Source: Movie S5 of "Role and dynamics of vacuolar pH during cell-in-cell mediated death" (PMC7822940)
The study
The authors study cell-in-cell structures, in which one cultured cell is enclosed in a vacuole of another. They use the pH-sensing fluorescent protein keima to follow the pH around the inner cell and relate it to the inner cell's fate.

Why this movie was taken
It is one of several time-lapses of MCF10A cells (non-transformed human mammary epithelial line) stably co-expressing keima and EGFP-LC3; no drug treatment is mentioned. Left panel: merged fluorescence, with keima excited at 440 nm in green and at 550 nm in red (green means near-neutral, orange intermediate, red acidic), and GFP-LC3 in purple. Right panel: DIC of the same field. Cells were kept in suspension for 6 h, then plated on cover-glass dishes and filmed with a ×20 objective, about one frame per 10 min; the printed clock runs from 0 to 1131 min. No scale bar is given.

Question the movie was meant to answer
Does LC3 appear on the vacuole holding the inner cell, and if so, when relative to any changes in keima colour and in the inner cell's morphology?

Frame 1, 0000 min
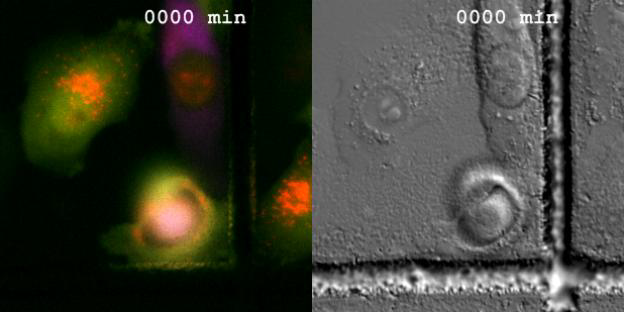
In this cell-in-cell structure, one MCF10A cell sits inside a vacuole of another, a state these epithelial cells can enter by entosis when they lose matrix attachment, as during the 6 h in suspension. In other work, host LC3 is added rapidly and only briefly to the membrane of an entotic vacuole, lysosomes then fuse with it and the inner cell is degraded; about 18% of inner MCF10A cells are instead released (PMC10907354). The movie asks whether and when LC3 marks this vacuole relative to acidification, which keima reports.

The inner cell is now round and smooth, with no obvious blebbing or fragmentation, so it is probably still intact. It carries strong, diffuse GFP-LC3 along with keima excited at both wavelengths, which argues against full acidification, although the overlap and the cell's thickness make its exact pH hard to read. A dark gap, probably vacuolar space, borders part of it, and no distinct LC3 ring is resolved. The host's thin, spread cytoplasm is near neutral, with acidic patches beside the vacuole, probably lysosomes. The flat neighbour shows the normal reference: near-neutral cytosol and clustered acidic puncta, probably lysosomes holding keima.

The elongated neighbour may hold a second inner cell. Its own cytoplasm has diffuse LC3 and little keima, but an oval, granular, LC3-free body with a sharp outline in DIC carries weak keima at both excitations, more acidic in its interior than at its rim. A nucleus is the alternative.

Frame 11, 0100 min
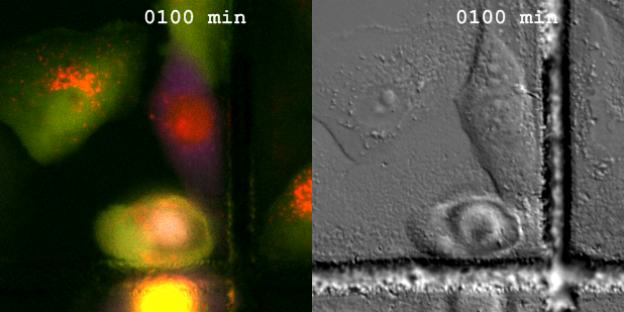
The body inside the elongated neighbour begins to acidify, which makes it the first structure here to change state. Its 550 nm keima signal is steady to 60 min, then more than doubles by 100 min while the 440 nm signal holds. At 70–80 min its sharp DIC outline disappears, its LC3-free profile narrows by about a quarter, and host LC3 rises around it and forms a few puncta nearby. That LC3 is no brighter than the adjoining cytoplasm and forms no distinct rim, so it is probably cytoplasm closing over a contracting vacuole; a faint, brief coat at the start of acidification cannot be excluded. Host nucleoli become visible beside the body, so it is not the nucleus, and an engulfed cell or corpse whose vacuole is receiving lysosomes fits best.

The tracked host reshapes around a retained, apparently intact inner cell. Between 0 and 20 min it gathers into a compact body, with much of its near-neutral cytoplasm to one side of the vacuole. It then pushes out thin lamellipodia (seen at 49 and 80 min) and withdraws them, so its actin machinery is active. The inner cell stays round. Its LC3 signal falls by about a quarter while its 440 nm keima does not, so its slight colour change reflects less LC3 or bleaching, not acidification. The vacuolar gap persists without a distinct LC3 rim.

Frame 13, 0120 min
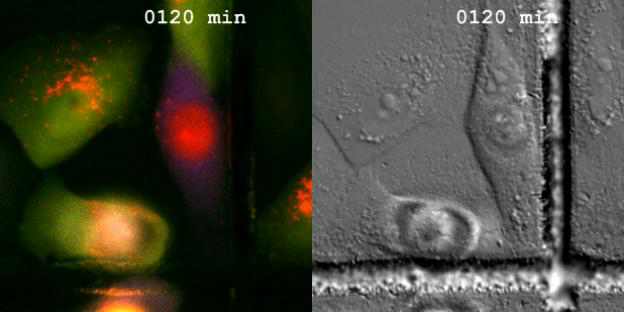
The host has polarised and begun to migrate, carrying the inner cell as cargo. It first sends a thin protrusion out from the side where its near-neutral cytoplasm had gathered, then broadens this into a lamella by 120 min. The vacuole follows at the rear, moving about one inner-cell diameter in 20 min. Actin-driven protrusion with contraction at the back probably powers this, and adhesion must now be firm enough to give traction.

The inner cell stays round and unfragmented, with diffuse LC3 and keima still excited at both wavelengths. Its 440 nm keima holds, so it shows no sign of acidifying. The vacuolar gap now lies mostly on its trailing side, and no LC3 rim outlines it. Acidic patches, probably host lysosomes, travel along beside the vacuole.

In the elongated neighbour, the round body acidifies further: its 550 nm keima signal strengthens again while the 440 nm signal falls by about a third, and DIC shows a granular, rounded structure there. This smooth, filled signal favours an acidified engulfed corpse over clustered lysosomes, without proving it. Host LC3 still forms no rim around it.

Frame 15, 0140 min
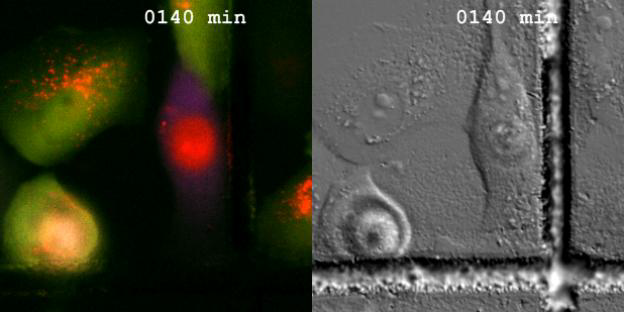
The host completes a migration step: its rear contracts and the body catches up with the front. The front spreads further at 130 min, then the lamella is drawn in as the rear retracts, leaving a compact teardrop by 140 min with one short tip toward the flat neighbour. The enclosed cell is carried about one of its own diameters. Actomyosin contraction and release of rear adhesions probably drive this, so the host remains mechanically competent despite its load.

The inner cell stays round and unfragmented. Its LC3 share continues to decline slowly while its 440 nm keima is steady, so acidification is not indicated. The trailing vacuolar gap narrows, and a dim space now lies on the other side of the inner cell, so this cell probably shifts inside a pliable vacuole. Still no distinct LC3 rim appears.

In the elongated neighbour, the round body keeps its strong 550 nm keima signal, consistent with an already acidified corpse.

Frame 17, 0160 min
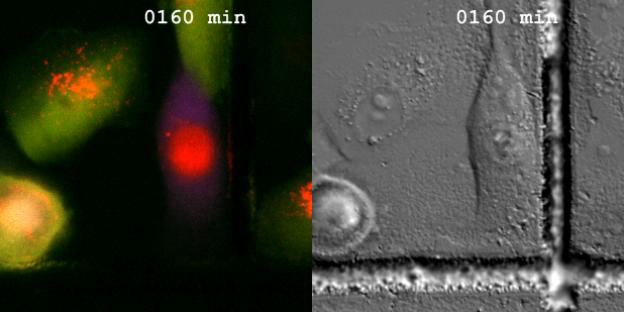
The host rounds up again and keeps travelling, drawing in its tip and carrying the enclosed cell about one inner-cell diameter toward the side where its cytoplasm had been massed. Most of this shift occurs by 150 min and then slows, which fits a contractile recoil as adhesions release; part of the host now lies outside the field.

The inner cell remains round and unfragmented, with mixed keima and LC3 signal, and shows no acidification: its 440 nm keima does not fall. The surrounding host cytoplasm brightens at both excitations, as expected when rounding stacks cytosol, lysosomes and inner cell in depth, so a pH change cannot be inferred. Acidic patches, probably lysosomes, now follow part of the vacuole's edge, positioned for fusion that is not itself resolved. No clear LC3 rim appears.

In the flat neighbour, scattered acidic puncta gather into a tighter cluster beside the nucleus, probably by dynein transport along microtubules. The elongated neighbour's presumed corpse stays strongly acidic.

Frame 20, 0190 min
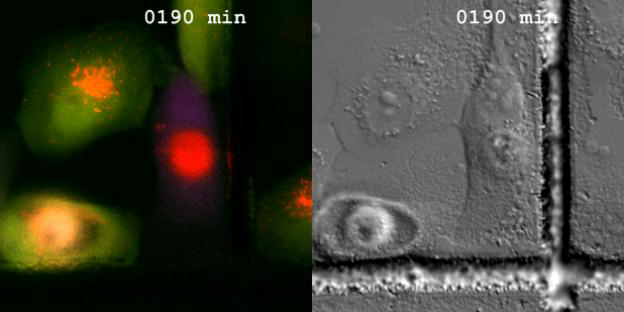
The host reverses direction and re-spreads, so its rounding at 160 min was a pause between migration steps. It sends a thin protrusion from the side opposite its last movement by 170 min and broadens this into a lamella by 180 min. The body then follows, becoming elongated by 190 min. Renewed actin-driven protrusion probably re-polarised it, and the nearby ridge in the dish may guide its alignment.

The inner cell is carried along, still round and unfragmented. As the host flattens, a dark vacuolar space reappears on the leading side, which fits a loosely held cell lagging in a pliable vacuole. Keima remains excited at both wavelengths under thinner cytoplasm, with no acid shift. Acidic puncta, probably host lysosomes, sit around the vacuole, but neither fusion nor an LC3 rim is resolved.

The flat neighbour extends a lamella to the elongated cell while its acidic puncta stay clustered. The presumed corpse remains acidic.

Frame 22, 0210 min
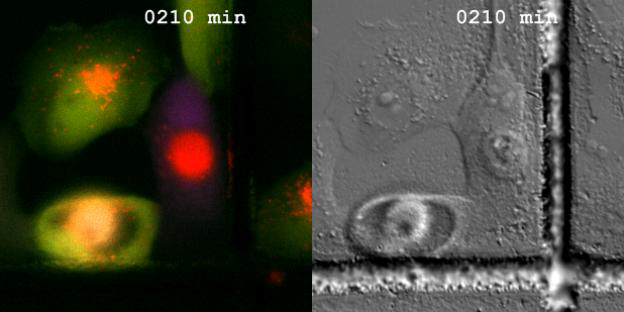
The host finishes this migration step and pulls its body up to the elongated neighbour. It puts out a small, thin protrusion near that cell at 200 min. By 210 min this is no longer distinct, and the rear has drawn in, leaving a compact oval with a short tip toward the neighbour. This again fits protrusion followed by actomyosin contraction, with contact perhaps slowing further advance.

The vacuolar space now shows on both sides of the inner cell, and host cytoplasm forms a rim around it. The vacuole may be swelling with fluid, but reshaping of the host could also have exposed space that was already there. The inner cell remains round and unfragmented. Its LC3 has dropped to about half its starting level while its 440 nm keima has not fallen, so the changing mixture is not acidification; the vacuole edge carries acidic puncta but no LC3 ring.

In the elongated neighbour, DIC now outlines the acidic body as a sharper circle with granular contents, strengthening the engulfed-corpse reading. A separate small acidic body appears at 200 min on the ridge, beyond the elongated neighbour's tail, and is not yet inside any cell seen here.

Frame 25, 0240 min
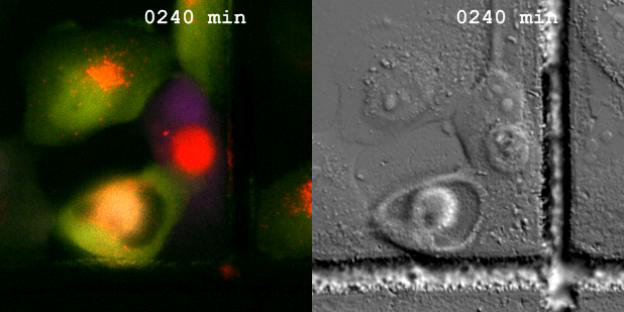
The host resumes its advance after a pause: it stays compact at 220 min, then spreads thin near-neutral cytoplasm up to the elongated neighbour by 230 min and slightly across its edge by 240 min, while its rear tapers. Contact therefore only delayed it. Renewed actin-driven protrusion probably pulls the body along, with the cells overlapping rather than fusing, since their contents remain distinct.

The vacuole keeps a wide, cell-free crescent on the leading side even as the host reshapes, while the gap behind narrows. This supports a genuine fluid-filled space in which the inner cell sits off-centre. That cell remains round and unfragmented; its LC3 keeps declining, while keima excited at 440 nm changes little, so acidification is still not indicated. Acidic puncta still dot the vacuole's margin, without a resolved LC3 ring.

The separate small acidic body travels along the ridge and past the ridge crossing by 240 min, toward the elongated neighbour's tail. It is probably a fragment or vacuole carried in a thin process, though no carrier is resolved. Beside the presumed corpse, a small acidic punctum becomes distinct, probably a lysosome.

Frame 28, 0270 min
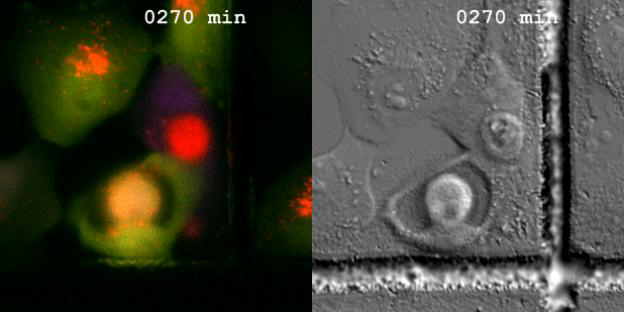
The host pauses beside the elongated neighbour and reshapes rather than advancing, with its thickest near-neutral cytoplasm gathered along one side of the vacuole. The inner cell shifts from off-centre toward the middle, so space opens on its trailing side while the leading crescent persists. Free movement inside a fluid-filled vacuole, helped by host reshaping, explains this best; inner-cell shrinkage is not evident.

The inner cell remains unfragmented, and by 270 min DIC gives it a smoother, rounder outline. With space now on both sides, its signal owes less to overlapping cytoplasm there. Its keima is still excited at both wavelengths, with a small dip at 440 nm, so it is at most mildly acidified, and smooth rounding alone does not establish death. Acidic puncta, probably host lysosomes, become more distinct where the massed cytoplasm meets the inner cell. They are placed for fusion, but neither fusion nor an LC3 ring is resolved.

The small acidic body that came along the ridge leaves it at 250 min, where DIC shows a refractile particle, and lies in or against the elongated neighbour's tail from 260 min. This neighbour has probably taken it up or drawn it in. The presumed corpse stays strongly acidic.

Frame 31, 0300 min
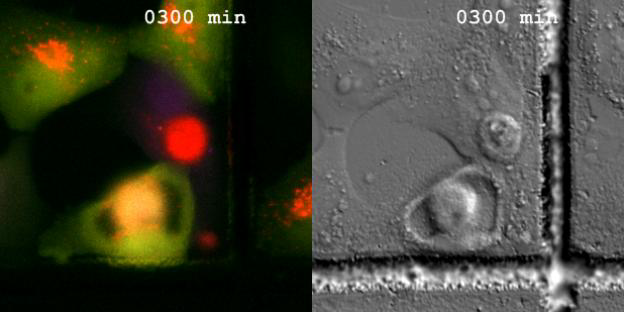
The host stays beside the elongated neighbour and re-polarises rather than moving on. It draws into a narrower shape by 290 min, then by 300 min sends a thin, near-neutral protrusion along the ridge, away from that neighbour. This is probably another actin-driven attempt to change direction.

Vacuolar space persists on both sides of the inner cell through this reshaping, supporting a stable fluid-filled vacuole. The inner cell is still a single, unfragmented body, though its DIC outline softens by 300 min. Membrane change, altered focus or overlying host cytoplasom could all explain that, so it is not evidence of death. Its 440 nm keima recovers from the small dip at 270 min, which weakens the idea of steady acidification. Acidic puncta, probably host lysosomes, change position along the vacuole's margin, but no fusion or LC3 rim is resolved.

The flat neighbour migrates away, its perinuclear lysosome cluster travelling with it, and leaves a widening gap. The small acidic body stays in the elongated neighbour's tail, and the presumed corpse stays strongly acidic.

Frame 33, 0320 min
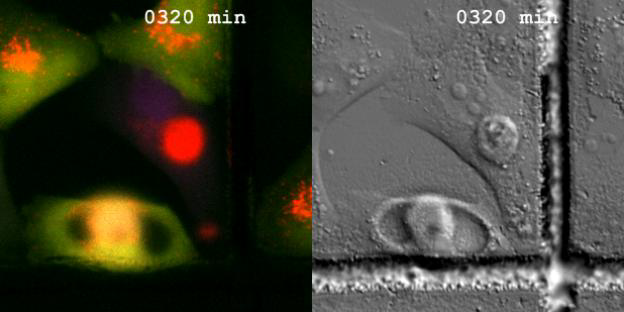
The host flattens and aligns along the ridge, so the attempted turn at 300 min becomes a real change of axis. By 310 min it has withdrawn its corner from the elongated neighbour's edge and become a long oval. By 320 min thin near-neutral cytoplasm extends from both ends. Contact guidance by the ridge, with actin-driven spreading, probably sets this shape.

The vacuole stretches with its host, which supports a pliable, fluid-filled compartment. The inner cell now bridges its narrow axis, with straighter flanks and a space at each end. Compression by the flattening host probably holds it there, so this shape is not evidence of death. It remains unfragmented, and DIC shows a small internal depression, possibly nuclear or vacuolar detail. Its keima stays excited at both wavelengths with no sustained acidic shift. Acidic puncta, probably host lysosomes, lie along the margins of the spaces, but no LC3 rim appears even where these edges are clearly exposed.

The flat neighbour keeps migrating away. A second flat, near-neutral cell, with its own cluster of acidic puncta, spreads into the space beside the elongated neighbour's far end. The presumed corpse stays strongly acidic.

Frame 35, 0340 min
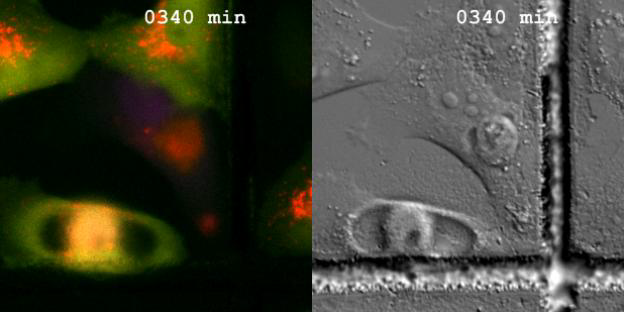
The abrupt event is in the elongated neighbour: its presumed corpse compartment loses its acidity. It holds strong acidic keima through 330 min. By 340 min the 550 nm signal has fallen by more than half while the 440 nm signal has risen by about three-quarters, and the keima fills a dim, irregular patch instead of a sharp disc. DIC still shows a granular round body, now with a crescent-shaped space beside it. A rise at 440 nm means neutralisation, so the vacuole membrane probably became leaky or lost its proton gradient; rupture of the corpse alone inside an acidic vacuole would not raise the pH. The total drop suggests that some keima also leaves or is diluted. Gradual proteolysis fits less well, because the drop is sudden and keima is acid-stable (PMC7279612). The cytosol does not visibly brighten, so the destination is unknown. Nearby lysosome-like puncta stay bright, which argues against a general loss of focus or illumination.

The original host glides along the ridge away from this neighbour, retracting its rear tip while thin cytoplasm spreads ahead. Its inner cell still bridges the vacuole between two spaces, unfragmented. The internal depression deepens in DIC, perhaps a growing inner-cell vacuole, but keima shows no acidic shift and no LC3 rim appears.

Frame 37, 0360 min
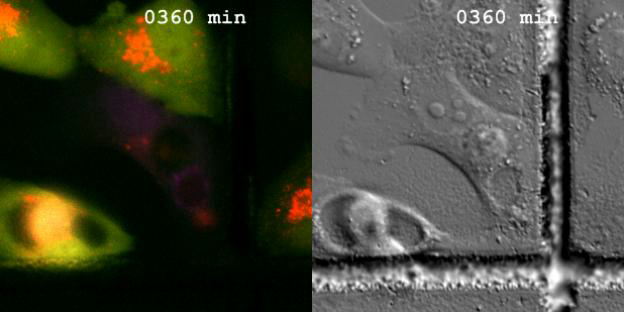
A clear LC3 ring appears for the first time, but on a vacuole in the elongated neighbour, not the one holding our tracked inner cell. DIC shows a new, irregular outline toward that neighbour's tail by 350 min, with a trace of LC3 at its edge. It rounds into an apparently empty vacuole with a distinct LC3 rim by 360 min. It lies between the presumed corpse and the small acidic body in the tail. It could be a macropinosome, a swollen vacuole or membrane shed from the corpse's vacuole. In other work, a rise in vacuolar pH or membrane damage assembles V-ATPase, which recruits ATG16L1 and lipidates LC3 on such single membranes (PMC9604538), but this vacuole's origin is not visible here.

The presumed corpse beside it loses nearly all its remaining keima by 350 min. Both excitations now fall, so the reporter is mostly leaving or being diluted, not just changing pH, while DIC still shows a granular body of low relief. The LC3 ring therefore follows the keima loss; whether released corpse contents or the lost acidity trigger it is a guess.

The original host keeps gliding along the ridge, its rear tapering. Its inner cell remains one piece between two spaces, without sharp acidification or an LC3 rim; an acidic patch, probably lysosomal, persists at its edge.

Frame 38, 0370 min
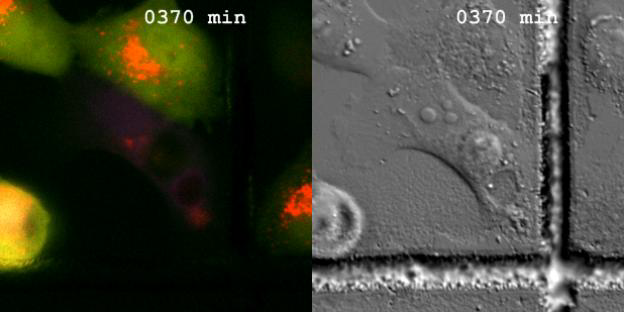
The host snaps its stretched body back into a compact, rounded form as it moves along the ridge. The pointed rear seen at 360 min is gone, and the cell has travelled partly out of the field. Release of rear adhesions followed by actomyosin recoil probably drives this fast step, as in its earlier contractions. The trailing vacuolar space shrinks to a dim pocket as host cytoplasm thickens around it, so the narrowing need not mean lost fluid. What remains visible of the inner cell keeps keima excited at both wavelengths, with no LC3 rim.

With the host leaving, the elongated neighbour is the better cell for the movie's question. Its new vacuole keeps a fainter LC3 rim, while DIC shows a more angular outline, so the membrane may be deforming or shrinking; one weaker frame does not establish LC3 loss. The presumed corpse beside it remains granular in DIC but nearly empty of keima, so the signal loss is sustained.

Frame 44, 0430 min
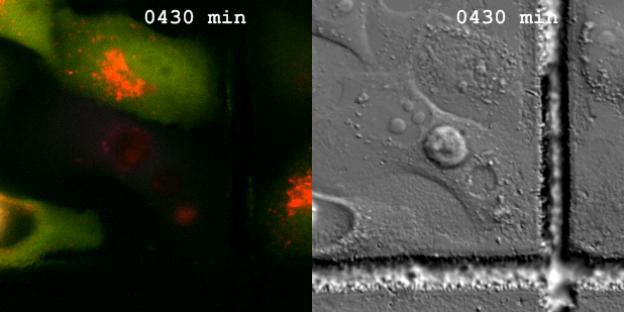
The elongated neighbour now gives the movie's clearest sequence: LC3 coats the presumed corpse's vacuole, and its contents re-acidify as the coat peaks and fades. Through 380 min the body holds only dim keima without an acid bias. A complete LC3 ring is clear by 390 min, strongest at 400–410 min, fading at 420 and essentially gone by 430 min. Acidic keima is distinct inside from about 400 min and outlasts the ring. Lysosomes probably fuse with the LC3-marked membrane, and acidic puncta beside it fit that supply; in other work LAMP1 reaches entotic vacuoles about 30 min after LC3 (PMC10907354). The restored signal is only about a fifth of that before 340 min, so most keima was lost with the acidity, which supports a leak that was later sealed. In DIC the corpse recovers relief from 390 min and tightens into a sharper, rounder sphere.

The smaller vacuole follows the same order, losing its LC3 rim by about 380 min as weak acidic keima appears within it. Membrane damage or proton imbalance could have triggered LC3 lipidation in both; neither is reported directly here.

The original host re-spreads, exposing a large vacuolar space, and extends a lamella by 430 min; its inner cell is largely out of view.

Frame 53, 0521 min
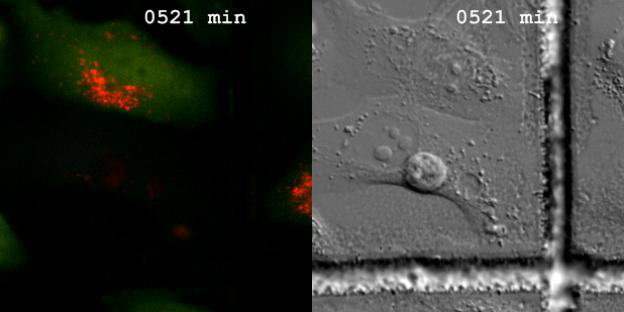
The elongated neighbour has entered a digestive phase, holding its corpse in a vacuole that stays acidic after LC3 has gone. Filled, weak acidic keima persists in both this vacuole and the smaller one through 521 min, and neither LC3 rim returns, so LC3 marking was a transient step around re-acidification. The acidic body in the tail persists separately. Keima dims in all of them, but the sharp drop between 470 and 485 min also affects the second flat cell, so it is mostly an imaging change and cannot measure degradation; faint LC3 could be missed too.

In DIC the corpse stays round while its contents become coarser, and the smaller vacuole shrinks gradually, probably by losing fluid or membrane. Slow hydrolysis by lysosomal enzymes probably underlies the corpse's change. Its host keeps a smooth nucleus with distinct nucleoli and builds a taut, concave edge beside the corpse, so it remains alive and contractile.

The original host migrates out of view, leaving its inner cell's fate unresolved here.

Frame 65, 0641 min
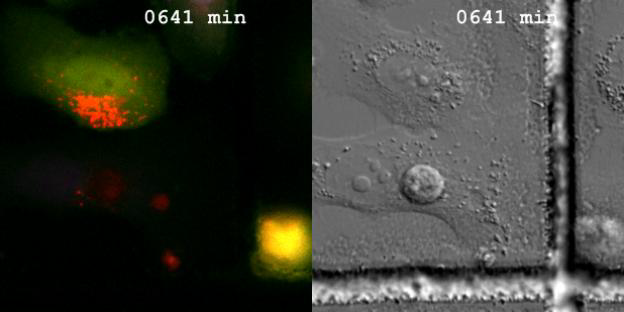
The elongated neighbour continues slow digestion and keeps its corpse acidic. The corpse remains one round, filled body with weak 550 nm keima, while in DIC its coarse lumps give way to finer, more even granules, probably as lysosomal enzymes break down its contents. The smaller vacuole condenses into a compact acidic body, consistent with loss of fluid and membrane. The older acidic body stays in the tail, now with a refractile granule in DIC. No LC3 rim returns. Stronger keima at 641 min should not be read as further acidification, since the second flat cell brightens too.

This host relaxes its taut edge and spreads cytoplasm past the corpse, while its nucleoli stay distinct, so digestion has not visibly harmed it. The second flat cell draws in its leading side around its clustered lysosomes.

A thick, rounded cell appears from about 601 min in the compartment across the ridge and stays near its corner to 641 min, with strong keima at both excitations. It is unlikely to be the original host, which left on the opposite side; whether it encloses a cell is unresolved, and its thickness probably adds to its brightness.

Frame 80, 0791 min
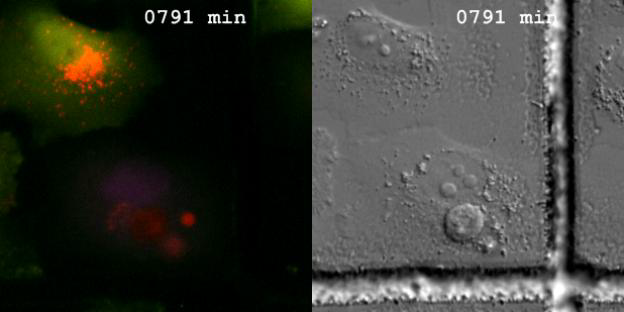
The elongated neighbour moves its cell body toward its former tail and takes its digestive compartments with it. Its far side draws in from about 691 min, forms a taut edge by 721 min and leaves a small remnant behind. By 791 min the cell has respread as a broad sheet, probably through actomyosin contraction followed by actin-driven protrusion. The nucleus and corpse travel together, closing the distance to the shrunken vacuole and to the older acidic body in the former tail. The three now lie close, but as distinct bodies, so no fusion is shown. The shrunken vacuole is the small, sharp sphere; the tail body, with its refractile granule, blurs from about 771 min, so it is probably moving out of the focal plane.

The corpse stays round and acidic while its coarse internal texture partly smooths in DIC, consistent with continued slow hydrolysis. Diffuse LC3 persists over the nuclear region without a vacuolar rim; its changing brightness follows frame-to-frame imaging fluctuations.

In the second flat cell, lysosomes pack tightly beside the nucleus by 691 min, probably by dynein transport, and some puncta later lie farther out as the cell spreads. A bright rounded cell, probably the one from the corner, lies beside it at 651 min and at the field's edge at 661 min. This is too far for crawling, so it is probably loosely attached.

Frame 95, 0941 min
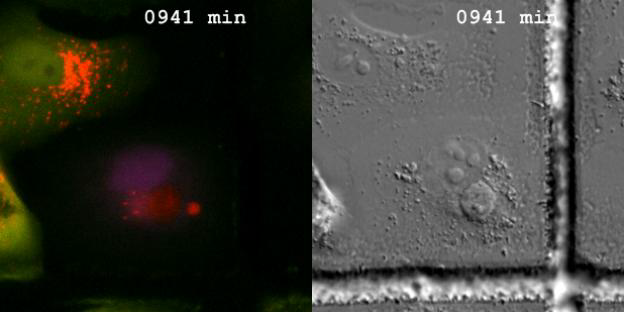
The elongated neighbour rearranges its digestive compartments while the corpse loses substance. At 791 min it holds three acidic bodies. The tail body, not the shrunken vacuole, meets the corpse by about 841 min, looks like an extension of it at 861 min and moves round its edge by 891 min. By 901–911 min it is no longer distinct, but a blurred acidic patch then emerges on the corpse's nuclear side by about 931–941 min. The simplest reading is that this vacuole slides past the corpse out of focus; fusion is not shown, and neighbouring lysosomes may add to the patch. The shrunken vacuole, which once carried LC3, stays a compact, separate acidic sphere. The corpse remains acidic but its DIC relief flattens, especially after about 861 min, which fits continued hydrolysis and export of its products. Its host keeps distinct nucleoli. No LC3 rim returns; the brighter nuclear-region LC3 follows frame-to-frame fluctuation.

In the second flat cell, lysosomes pack tightest at 821–841 min, then loosen into separate puncta by 941 min, probably as outward kinesin transport gains on dynein.

Near-neutral cytoplasm enters at the edge from about 801 min. Below it, another cell shows an LC3-rich round region at 841–871 min with a nucleolus-like sphere inside, so this is probably a nucleus, not an enclosed cell. The upper cell develops round, keima-poor vacuoles from about 861 min. Neither is shown to be the original host.

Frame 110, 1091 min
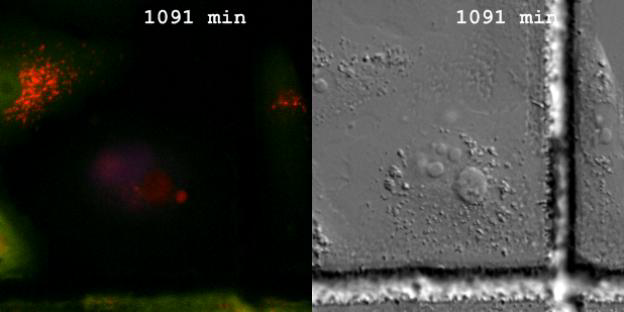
The elongated neighbour keeps digesting its corpse, without a new round of LC3 marking. The corpse stays acidic while its DIC outline tightens a little and its contents even out, probably because slow hydrolysis and export of products remove material. The shrunken vacuole, once LC3-rimmed, draws slightly closer to the corpse but stays a distinct sphere.

One acidic vacuole crosses the nuclear region. It lies between nucleus and corpse at 951–1011 min, where DIC shows a blurred round body from 971 min; its keima glow lies over the nucleus at 1031–1071 min and reaches the nucleus's far side by 1091 min, with the blurred body passing the largest nucleolus. It is probably the former tail body, which had just slipped round the corpse, now above or below the nucleus and out of focus; true acidification of the nucleus is unlikely. Movement of the cell and motor transport could both carry it. Small lysosome-like puncta stay beside the corpse, so they do not account for the moving glow. The nucleoli remain distinct.

The second flat cell moves outward with its perinuclear lysosomes. The thick near-neutral cell at the edge carries large round, keima-poor vacuoles as it withdraws; whether it is the original host, or still holds an inner cell, remains unresolved.

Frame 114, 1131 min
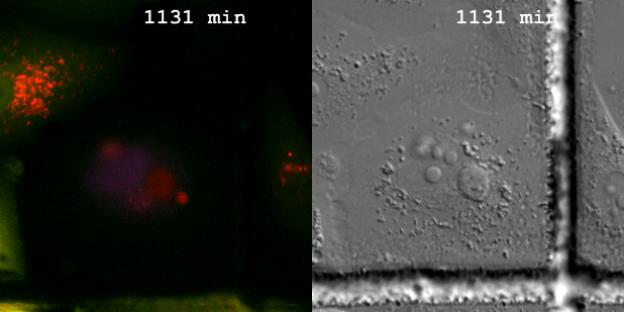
The elongated neighbour ends the movie alive, still digesting its corpse. The corpse remains acidic, its DIC outline slightly more oval and its contents smoother. The shrunken vacuole stays a separate acidic sphere, and no LC3 rim returns. The vacuole that crossed the nucleus reaches its far edge by 1111–1131 min as a compact acidic spot with a blurred round body in DIC. If it is the former tail body, all three digestive compartments end the movie separate and acidic.

Nearby, the second flat cell keeps its lysosomes clustered beside the nucleus, and the near-neutral cell at the edge pushes out a lobed, probably actin-driven protrusion at 1131 min.

In this neighbour, then, a distinct LC3 ring coats the corpse vacuole only transiently, after its acidic keima falls and overlapping re-acidification, with visible rounding and smoothing of the contents following. This order suggests, but cannot prove, that LC3 promotes lysosome fusion. The originally tracked inner cell shows no LC3 ring while in view; its fate remains unknown.

